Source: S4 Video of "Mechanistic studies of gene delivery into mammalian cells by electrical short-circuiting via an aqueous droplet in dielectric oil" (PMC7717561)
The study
The authors place a small water droplet containing mammalian cells in insulating oil between two electrodes under a strong DC electric field. Depending on field strength, the droplet either bounces between the electrodes or short-circuits them. They compare what these two modes do to the cells.

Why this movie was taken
To look at the cells inside a droplet during bouncing, here at the cathode, which lies on the left side of the view. A companion movie shows the anode. The caption does not repeat the setup; the companion's is a 3 µl droplet of Opti-MEM with 30,000 HEK293 cells, in silicone oil in a 12-well plate, pin electrodes 10 mm apart, 3.5 kV DC, and is presumably the same here. Inverted microscope, no fluorescent marker described; companion: 10× objective, 30 frames per second. Filmed a few minutes after bouncing began. Many frames in the file are repeats, so real timing is uncertain; no scale bar is given.

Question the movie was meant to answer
How are the cells distributed inside the droplet, and does this change, while it is at the cathode?

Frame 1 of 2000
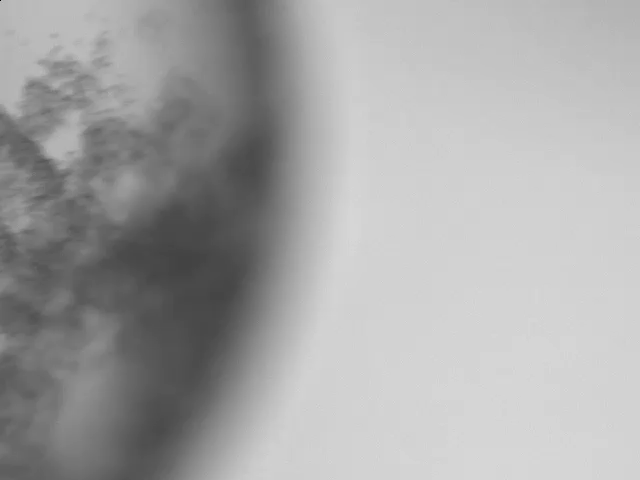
The system is probably a dense suspension of detached HEK293 cells, about 10,000 per microlitre if the companion's recipe holds, in a droplet of conductive medium surrounded by insulating silicone oil. Such a droplet typically takes on charge when it touches an electrode, is driven to the opposite one, and reverses its charge there. While it bounces, mobile ions should screen most of the field from its interior, so the cells probably experience mainly gravity, fluid flow and brief transients at contact. In a short circuit, by contrast, current runs through the medium and could charge and permeabilise cell membranes. This movie asks where the cells sit during the cathode phase, and whether flow or charge redistributes them.

At the start, only the anode-facing end of the droplet is in view, and it is rich in cells: granular clumps and strands reach up to the dark rim, with a few clearer pockets of medium between them. The rest of the droplet lies beyond the field, so its overall cell distribution cannot be judged yet. HEK293 cells tend to aggregate (PMC13316624), and settling and stirring could both gather them. The slight streaking of the clumps along the electrode axis suggests that they are moving. Toward the oil, the broad dark band mixes refraction at the curved interface with probable out-of-focus cells, so cell density there cannot be judged. Neither membrane state nor viability can be read without a marker.

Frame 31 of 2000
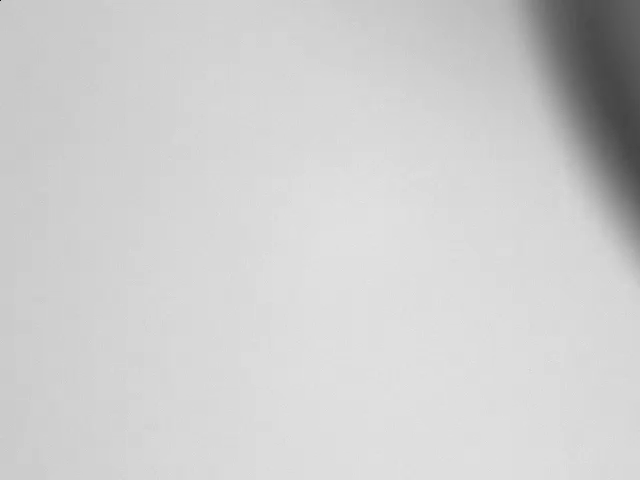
The droplet probably reverses its charge at the cathode and is then driven toward the anode, carrying its cells with it. Its anode-facing rim moves a little further toward the cathode, turns back within view and crosses the field, until only the trailing rim remains. Contact itself lies out of view, so the charge transfer is inferred.

The passing droplet now shows nearly its whole length: most cells are massed in its anode-facing part, while the cathode-facing side holds only scattered specks, probably single cells, small groups or debris. The HEK293 cells form rounded, lobed aggregates with gaps between them. Recognisable strands and gaps survive the reversal, and the clumps keep their arrangement while leaving, so they travel with the droplet rather than dispersing.

The dense anode-facing end was already present before the turn, so this contact probably did not create the asymmetry. Settling, internal circulation over earlier bounces and cell adhesion could explain it; electrophoresis of negatively charged cells away from the cathode would also fit, but screening should weaken it.

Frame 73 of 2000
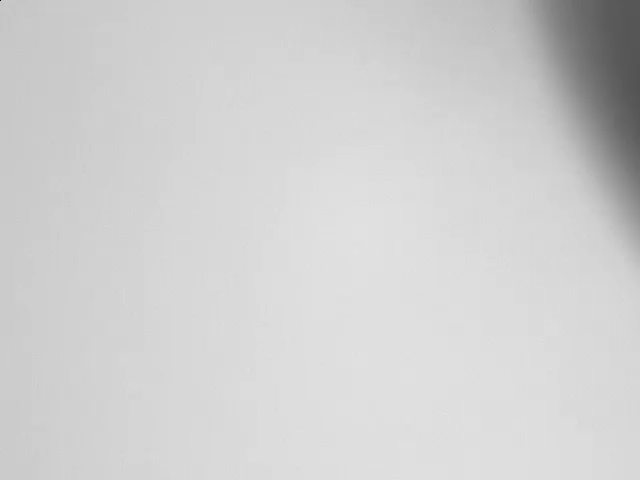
The droplet completes an excursion away from the cathode and returns, so its HEK293 cells are carried through another bouncing cycle. Its trailing rim leaves, only oil remains near the cathode for most of the interval, and then the cathode-facing rim reappears at almost the same place and angle. The likely driver is a second charge reversal at the anode: having probably left the cathode negative, the droplet would now be positive and pulled back. That contact is out of view.

No cells can be seen in the returning sliver, so whether the anode-facing mass survived the trip is still open. The oil left behind shows no cloud of cells, so there is no sign of bulk leakage. One small speck lies in the oil just after departure and another, possibly the same one, is seen soon afterward further toward the anode; it could be debris or a tiny satellite droplet, and wake flow or its own charge could move it.

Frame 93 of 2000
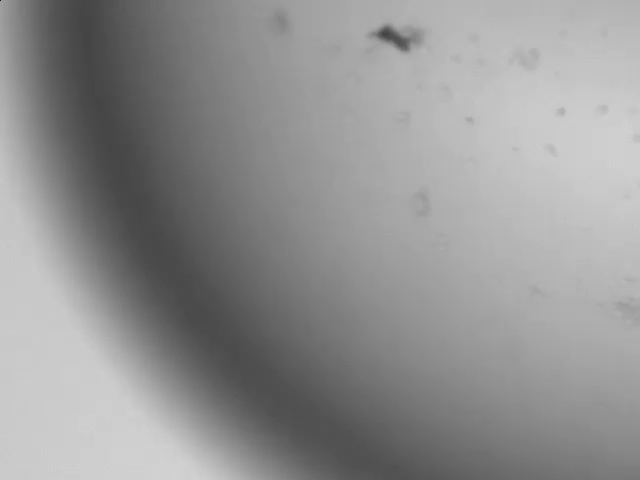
The droplet again moves toward the cathode, probably because it carries positive charge from the anode, and it brings its sparsely populated end first. The cathode-facing part holds mostly clear medium with scattered specks, some small enough to be single HEK293 cells or debris, plus a few larger bodies and one dark, ragged clump that could be compacted or dead cells or foreign debris. The uneven distribution noted before therefore appears to persist through a full trip, although the anode-facing cell mass is still out of view; only a faint granular patch shows toward it.

The clump and a nearby ring-like body travel together toward the cathode, keeping nearly the same spacing, so the medium carries them with little local mixing. The leading rim advances slightly faster than they do. The droplet face may be stretching toward the cathode, or the interior fluid may be lagging; refraction at the curved edge could exaggerate either. Nothing here singles out electrophoresis.

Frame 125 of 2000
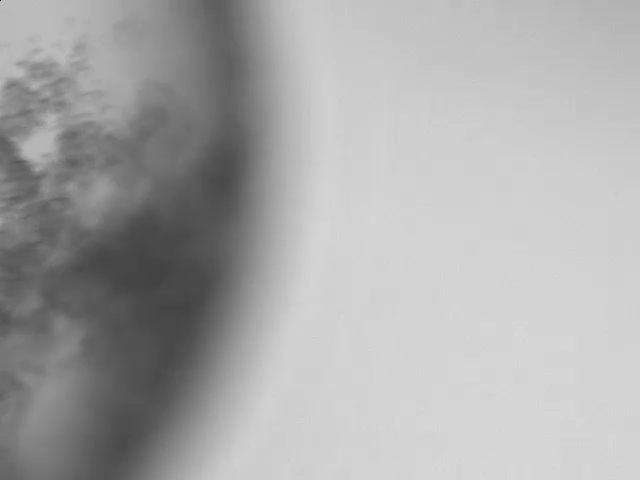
The HEK293 cell mass has survived the round trip. As the droplet crosses toward the cathode, nearly clear, speck-dotted medium passes first, then large lobed aggregates, then a dense zone merging with the anode-facing rim, where refraction and defocus hide the cells. This answers the question left open earlier: the cells stay crowded on the anode side whether that side leads or trails, so simple lagging behind the moving droplet does not explain the asymmetry. Since the applied field keeps its direction, weak electrophoresis remains possible, as do steady circulation and adhesion.

The lobes and the gaps between them keep their arrangement during the crossing, so cohesion resists the stirring. If the droplet is 3 µl, its width suggests lobes roughly 100–200 µm across, probably holding many cells, while the smallest specks are about single-cell size. Near the end, the trailing rim gains slightly on the aggregates; with the earlier gain of the leading rim, this hints that the cells lag a little, although the oblique path could contribute.

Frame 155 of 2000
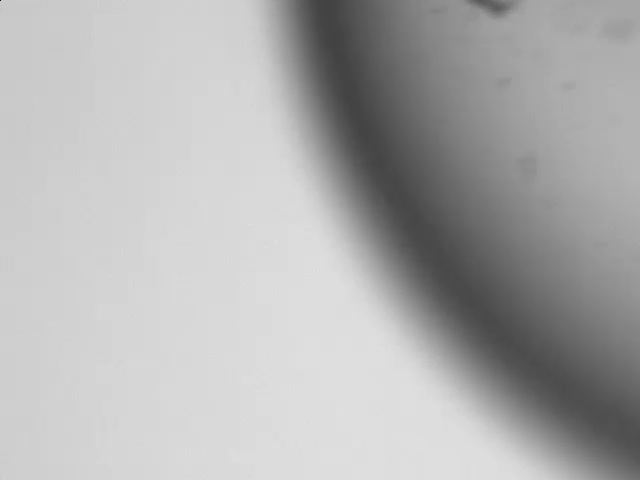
The droplet again reverses near the cathode, probably trading positive for negative charge at a contact out of view, and carries its cells back toward the anode. Its anode-facing rim stays in the field throughout and turns back smoothly. The cell-rich side now leads: lobed aggregates cross first, then speck-dotted medium, then the cathode-facing rim with its ragged dark clump. This turn moved no visible cell mass to the cathode side, so the asymmetry is a stable state that bouncing does not quickly erase.

Just after the turn, the dense zone behind the anode-facing rim looks wider and paler than before it, so the droplet front has probably pulled ahead of the aggregates, through stretching or fluid lagging inside; optics at the curved edge may add to this. Later the trailing rim closes on the ragged clump, which again suggests lag or shape recovery. The lobes and gaps meanwhile cross as a nearly rigid unit, as expected if HEK293 cells adhere to one another. No aggregate visibly breaks up, though membrane damage would go unseen.

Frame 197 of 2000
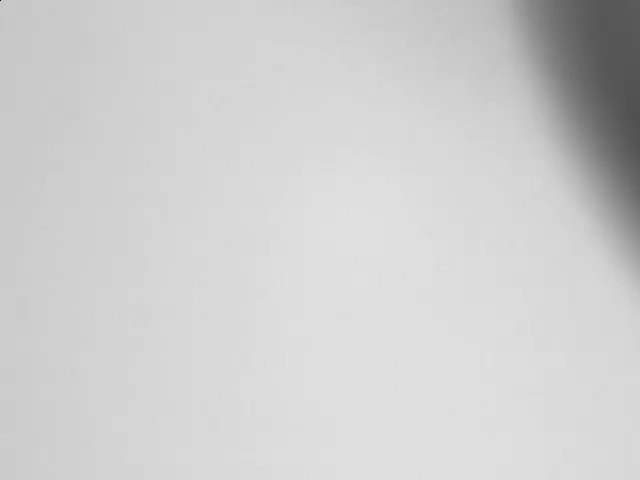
The droplet makes another trip away from the cathode and starts back, presumably after trading negative for positive charge at the anode, out of view. After the trailing rim leaves, only oil remains near the cathode for most of the interval; then the cathode-facing rim re-enters, too little of it to show any HEK293 cells. Whether the anode-side cell mass survives this second trip therefore cannot yet be judged.

This reappearance comes about 124 file frames after the previous one, so the bouncing looks roughly regular, although repeated frames make that timing approximate. A steady rhythm would mean that charge uptake and oil drag change little between cycles, giving the cells similar stirring each time. It also fits continued bouncing rather than short-circuiting.

The oil left behind shows no cell cloud, and not even the speck seen after the earlier departure, so that speck was probably incidental rather than shed on every bounce.

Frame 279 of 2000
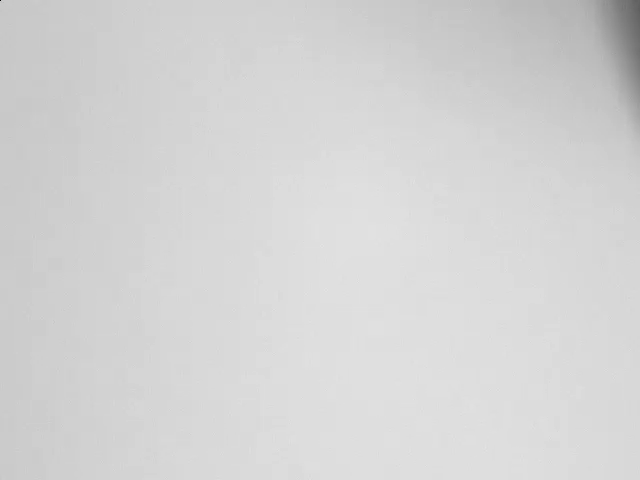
The HEK293 cell mass has survived a second trip to the anode and another turn near the cathode, so the question left open last time is settled: the anode-side crowding persists across cycles. On the way in, speck-dotted medium with the ragged clump passes first, then the lobed aggregates, then the dense zone at the anode-facing rim. That rim turns back within view, the contact and probable charge reversal do not show, and the aggregates lead back out until only the trailing rim remains.

The same lobes and gaps are recognisable, so cell adhesion still holds them together, but the cells are not fixed within the droplet. Compared with the previous visit at the same stage of crossing, the whole raft has turned by a little over 2° with almost no change of shape, while the rim and its path are unchanged. A slow net circulation of the contents probably does this, and the turn does not reverse with travel.

Within this visit there is also a reversible change: after the turn, lobes nearer the anode sit slightly further out and small specks slightly nearer the cathode, relative to the central lobe. Flow along the electrode axis, perhaps from droplet stretching, probably spreads the contents; changing refraction could contribute. The oil left behind shows no shed cells.

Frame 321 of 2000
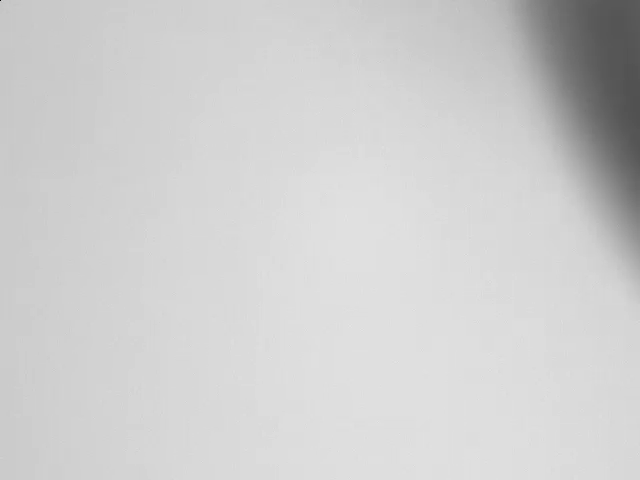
The droplet completes a third trip away from the cathode and begins to return, presumably after exchanging its charge at the anode, out of view. Its cathode-facing rim re-enters about 124 file frames after the last return, much as in the previous cycle. Repeated frames leave the true period uncertain, but this strengthens the case for a steady rhythm: the droplet probably takes up similar charge and meets similar drag each time, so its HEK293 cells should experience similar stirring on every cycle. A marked loss of water or change in droplet size would be expected to shift that rhythm, though small changes could go unnoticed.

The visible sliver is only the dark refracting rim, so the cells cannot be seen and the anode-side crowding remains untested for this trip. The oil near the cathode again stays free of visible cells or satellite droplets, which suggests that the interface keeps the suspension enclosed, at least in this part of the path.

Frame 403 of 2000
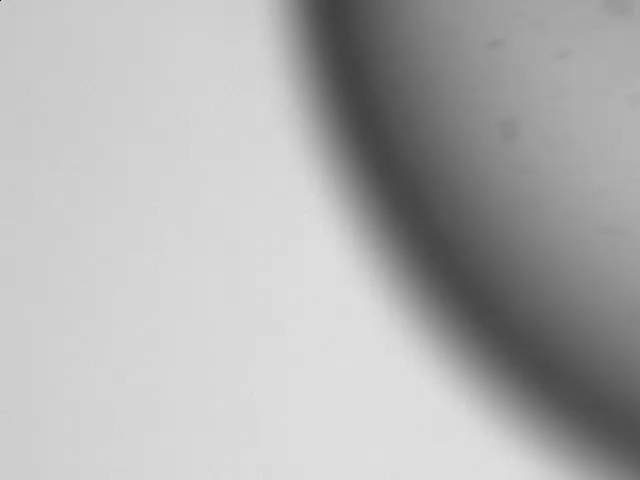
The HEK293 cell mass has survived a third trip: speck-dotted medium, the ragged clump, the lobed aggregates and the dense anode-side zone pass toward the cathode, and the familiar lobes return after a turn that the anode-facing rim makes in view. The raft of lobes has turned by roughly another 2.5° since the previous visit, in the same sense and with almost no deformation, so the net circulation continues. The oil behind the anode-facing rim is clear of cells, so no shedding is evident there.

The cells' lag is now clearer. A ring-like body lies about half as far from the cathode-facing rim when that rim trails as when it led, while the gap to the leading anode-facing rim widens. Because the shift reverses with travel, oil drag driving backward flow along the droplet surface, where settled cells may lie, probably explains it better than electrophoresis; stretching and edge optics could add.

The contents move roughly twice as far per file frame leaving as approaching, and streak more. In the companion anode movie the anode-bound leg is also about twice as fast, so the droplet probably carries more charge after the cathode than after the anode; leakage of fresh charge alone would instead make it leave the anode faster. Uneven oil flow is another possibility.

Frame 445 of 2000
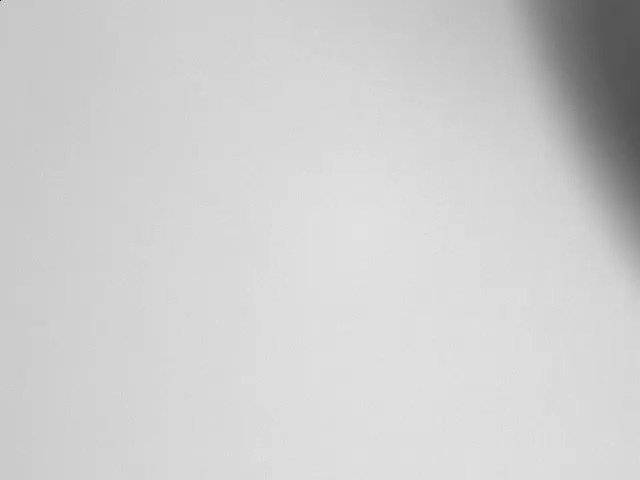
The droplet makes a fourth trip away from the cathode and starts back, presumably after exchanging charge at the anode, out of view. Its trailing rim, with a few specks still visible behind it, clears the field within about seven file frames. Only oil is then seen until the cathode-facing rim re-enters, again about 124 file frames after its last return. The HEK293 cells therefore probably get another similar round of stirring, with no sign of a switch to short-circuiting.

So regular a spacing might suggest replayed footage, but the lobes turn slightly between visits, so these are separate bounces. Repeated frames could still distort the true timing.

No cells show in the returning sliver, so their anode-side crowding is untested for this trip. The oil left behind again holds no visible cells.

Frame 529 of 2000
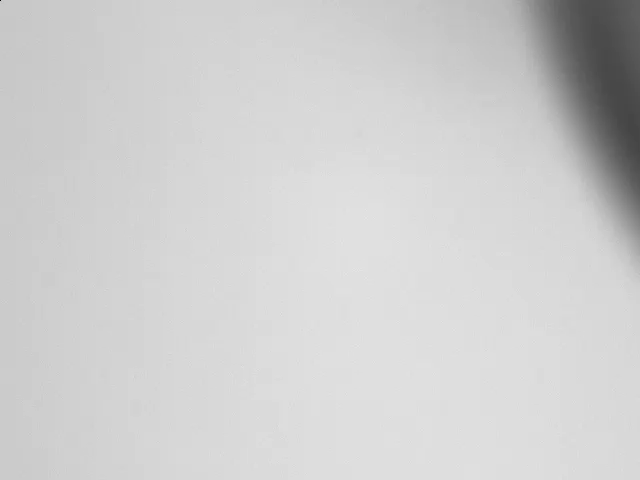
The droplet makes a fifth observed reversal near the cathode and sends its HEK293 cells back toward the anode, presumably after another exchange of charge out of view. Speck-dotted medium arrives first, followed by the lobed aggregates and the dense anode-side zone. After the turn the aggregates lead back, until only the trailing cathode-facing rim remains. Anode-side crowding has therefore survived this trip too, with no cells visible in the oil left behind.

Before and after the turn the same lobes and gaps are recognisable, but they skew: lobes on one side of the travel axis shift toward the anode, those on the other slightly toward the cathode. Internal shear could do this if adhesion joins the lobes loosely; line-by-line camera readout would produce a similar skew when motion reverses. A slower change does not reverse: compared at the same stage of arrival, the raft has turned by about another 2° since the previous visit, nearly rigidly, which readout cannot explain. The lobes nearest the anode also spread outward and blur on leaving, consistent with faster departure, defocus or repeated droplet stretching. No aggregate visibly detaches.

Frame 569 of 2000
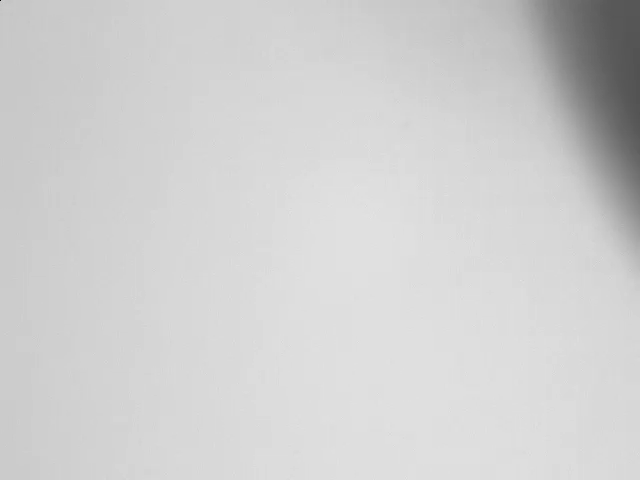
The droplet, with its HEK293 cells, makes a fifth excursion away from the cathode and starts back, presumably after another charge exchange out of view. The trailing rim clears the field within about seven file frames, only oil remains, and the cathode-facing rim re-enters between about 33 and 40 file frames after the rim was last seen, again about 124 after its previous return. This fits continued bouncing, though the cells stay hidden and their crowding on the anode side is untested for this trip.

The short absence tempers my repeated inference of anode contact. If the electrodes are 10 mm apart, the droplet must cross most of that gap twice in under 40 file frames, yet it spends over 80 on the cathode side. It may pause or move slowly near the cathode, or turn back early; unevenly repeated or missing frames could also explain this. The oil shows no clear sign of shed cells.

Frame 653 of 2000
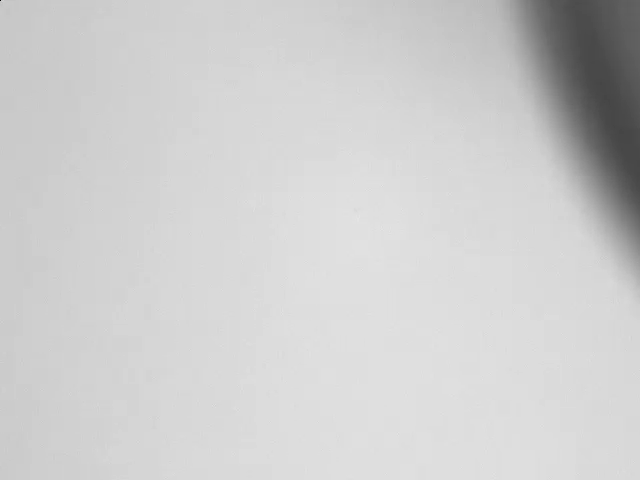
The droplet makes a sixth observed turn near the cathode and carries its HEK293 cells back toward the anode, so their anode-side crowding has survived the trip that was untested in my last note. Speck-dotted medium comes in first, then the lobed aggregates and dense zone, until only the anode-facing rim remains in view. That rim turns back at the edge of the field, probably with charge reversal at an unseen contact, and the aggregates lead out, leaving just the trailing rim.

The same lobes and gaps are recognisable on both sides of the turn, so cell adhesion still outweighs the stirring. The skew between them recurs with the same sense, which suits camera readout or repeatable shear. Beneath it, the raft has turned by about another 2° since the previous visit, so a slow rotation is accumulating within a droplet whose rim and path stay the same. On departure the specks smear along the travel axis and the rim moves faster than on approach, again consistent with more charge after the cathode than after the anode.

One small speck lies in the oil behind the anode-facing rim. It could be debris or a tiny satellite droplet, and is not evidence of bulk cell loss.

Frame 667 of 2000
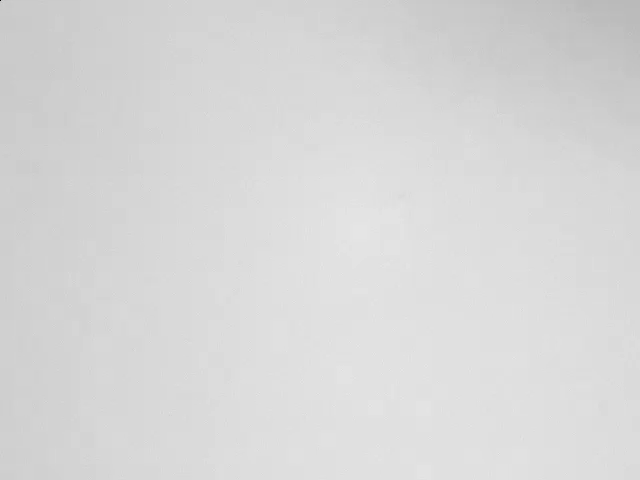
The droplet finishes its sixth observed departure from the cathode, taking its HEK293 cells toward the anode, presumably driven by negative charge picked up out of view. Its trailing rim clears the field within about two file frames, and only oil remains for the rest of the interval. The cells are hidden, so their anode-side crowding cannot be tested here. No cell cloud is left behind, so the interface still appears to hold the suspension together.

One very faint speck in the oil shifts the way the droplet went, then slows and nearly stops. If it is real and not compression noise, it is probably debris or a tiny satellite droplet drawn along by the wake, because viscous oil flow should fade as the droplet recedes. A strongly charged satellite would be expected to keep drifting in the field. This favours wake flow over charge for similar specks, including the one after the first departure, but repeated frames make its speed unreliable.

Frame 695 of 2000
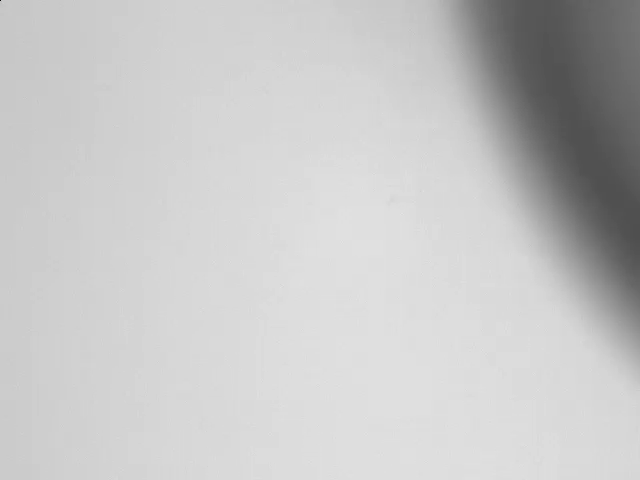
The droplet turns back beyond the field and brings its HEK293 cells toward the cathode again, presumably after exchanging charge at the anode. Only oil is present until the cathode-facing rim sweeps in within the last five or so file frames, about 125 after its previous return, so bouncing continues at nearly the same rhythm. The sliver shows only the dark refracting rim, leaving the cells' anode-side crowding untested for this trip, and the oil still contains no cloud of shed cells.

The faint oil speck is probably real, since it persists in nearly one place while the droplet is away. As the rim arrives, the speck appears to shift slightly toward the cathode, the direction the droplet is now travelling. Oil pushed ahead of the droplet would explain this, just as wake flow would explain its earlier drift the other way. Charge is not excluded: a positive speck would be attracted to a negative departing droplet and repelled by a positive returning one. The shift is small and the speck barely resolved.

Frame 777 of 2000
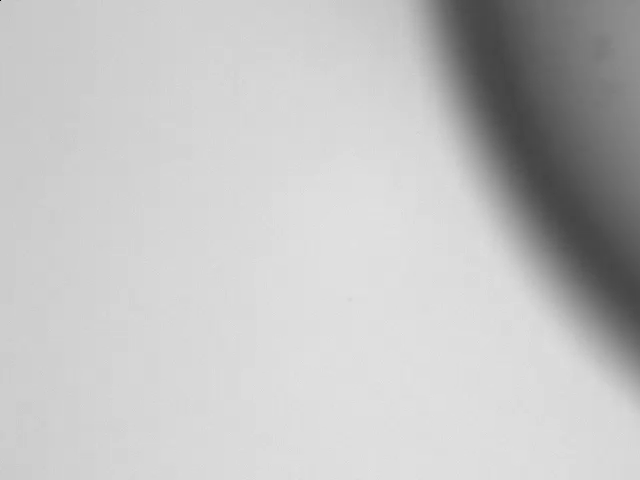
The droplet makes its seventh observed turn near the cathode and carries its HEK293 cells back toward the anode, presumably after an unseen charge exchange. Speck-dotted medium passes in first, then the familiar lobed aggregates and dense zone, so anode-side crowding has survived another trip. The raft has turned by roughly another 2.5° since the previous visit, and this rotation has carried the ragged clump to the very edge of the field.

On departure the aggregates again trail the droplet front, leaving a pale gap behind the anode-facing rim, and the ring-like body ends up about half as far from the cathode-facing rim as on arrival. This repeats the reversible lag, still best explained by drag-driven internal flow with some stretching.

The anode-side lobes were crisp on arrival but blur more than their neighbours on departure, so flow may lift them out of focus, though speed or changed refraction could contribute. No aggregate visibly detaches, and no cell cloud enters the oil.

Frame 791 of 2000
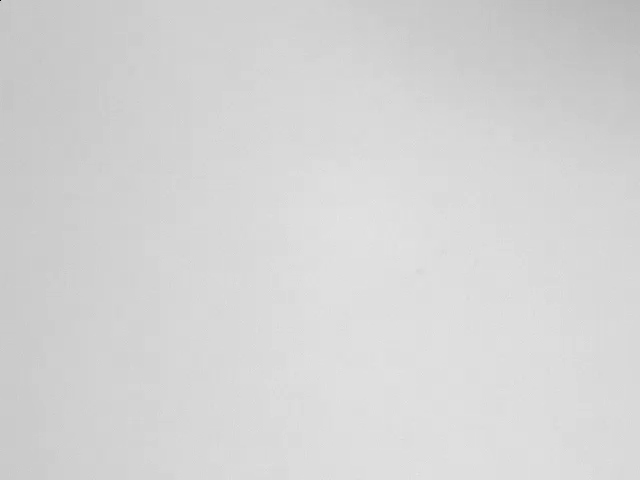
The droplet completes its seventh observed departure from the cathode, carrying its HEK293 cells toward the anode, presumably under the negative charge picked up at its unseen contact. The trailing rim clears the field within about five file frames, leaving only oil, so the cells' anode-side crowding cannot be tested for this trip. No cell cloud remains behind.

One faint speck in the oil follows the departing droplet, covering most of its path early, then slowing almost to a stop. It behaved much the same way after the previous departure, though along a different line, which strengthens the case that oil drawn into the wake moves it: viscous flow should die away as the droplet recedes, whereas a substantial fixed charge in the applied field should keep the speck drifting. It is probably debris or a tiny satellite droplet, though a single shed cell cannot be excluded. Repeated frames mean its speed should not be taken literally.

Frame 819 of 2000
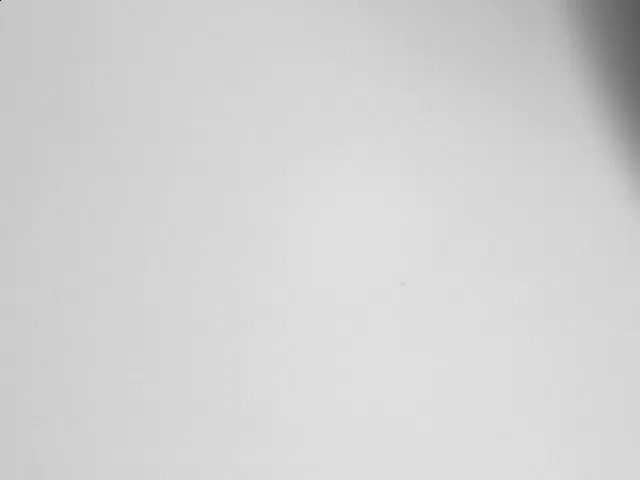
The droplet has reversed beyond the field and again carries its HEK293 cells toward the cathode, presumably with positive charge from an unseen anode contact. Its cathode-facing rim enters within the last five or so file frames, about 125 after the previous return, so the bouncing rhythm holds. Only the dark rim shows, leaving the cells' anode-side crowding untested for this trip, and the oil contains no cloud of shed cells.

The faint oil speck lingers, then moves toward the cathode and slightly sideways. It starts before the rim is visible and speeds up as the rim arrives, as expected if the approaching droplet pushes viscous oil ahead of it. The droplet has therefore probably turned back several file frames before re-entering.

Repulsion of a positive speck by the positive returning droplet would also fit. Oil flow remains the simpler explanation.

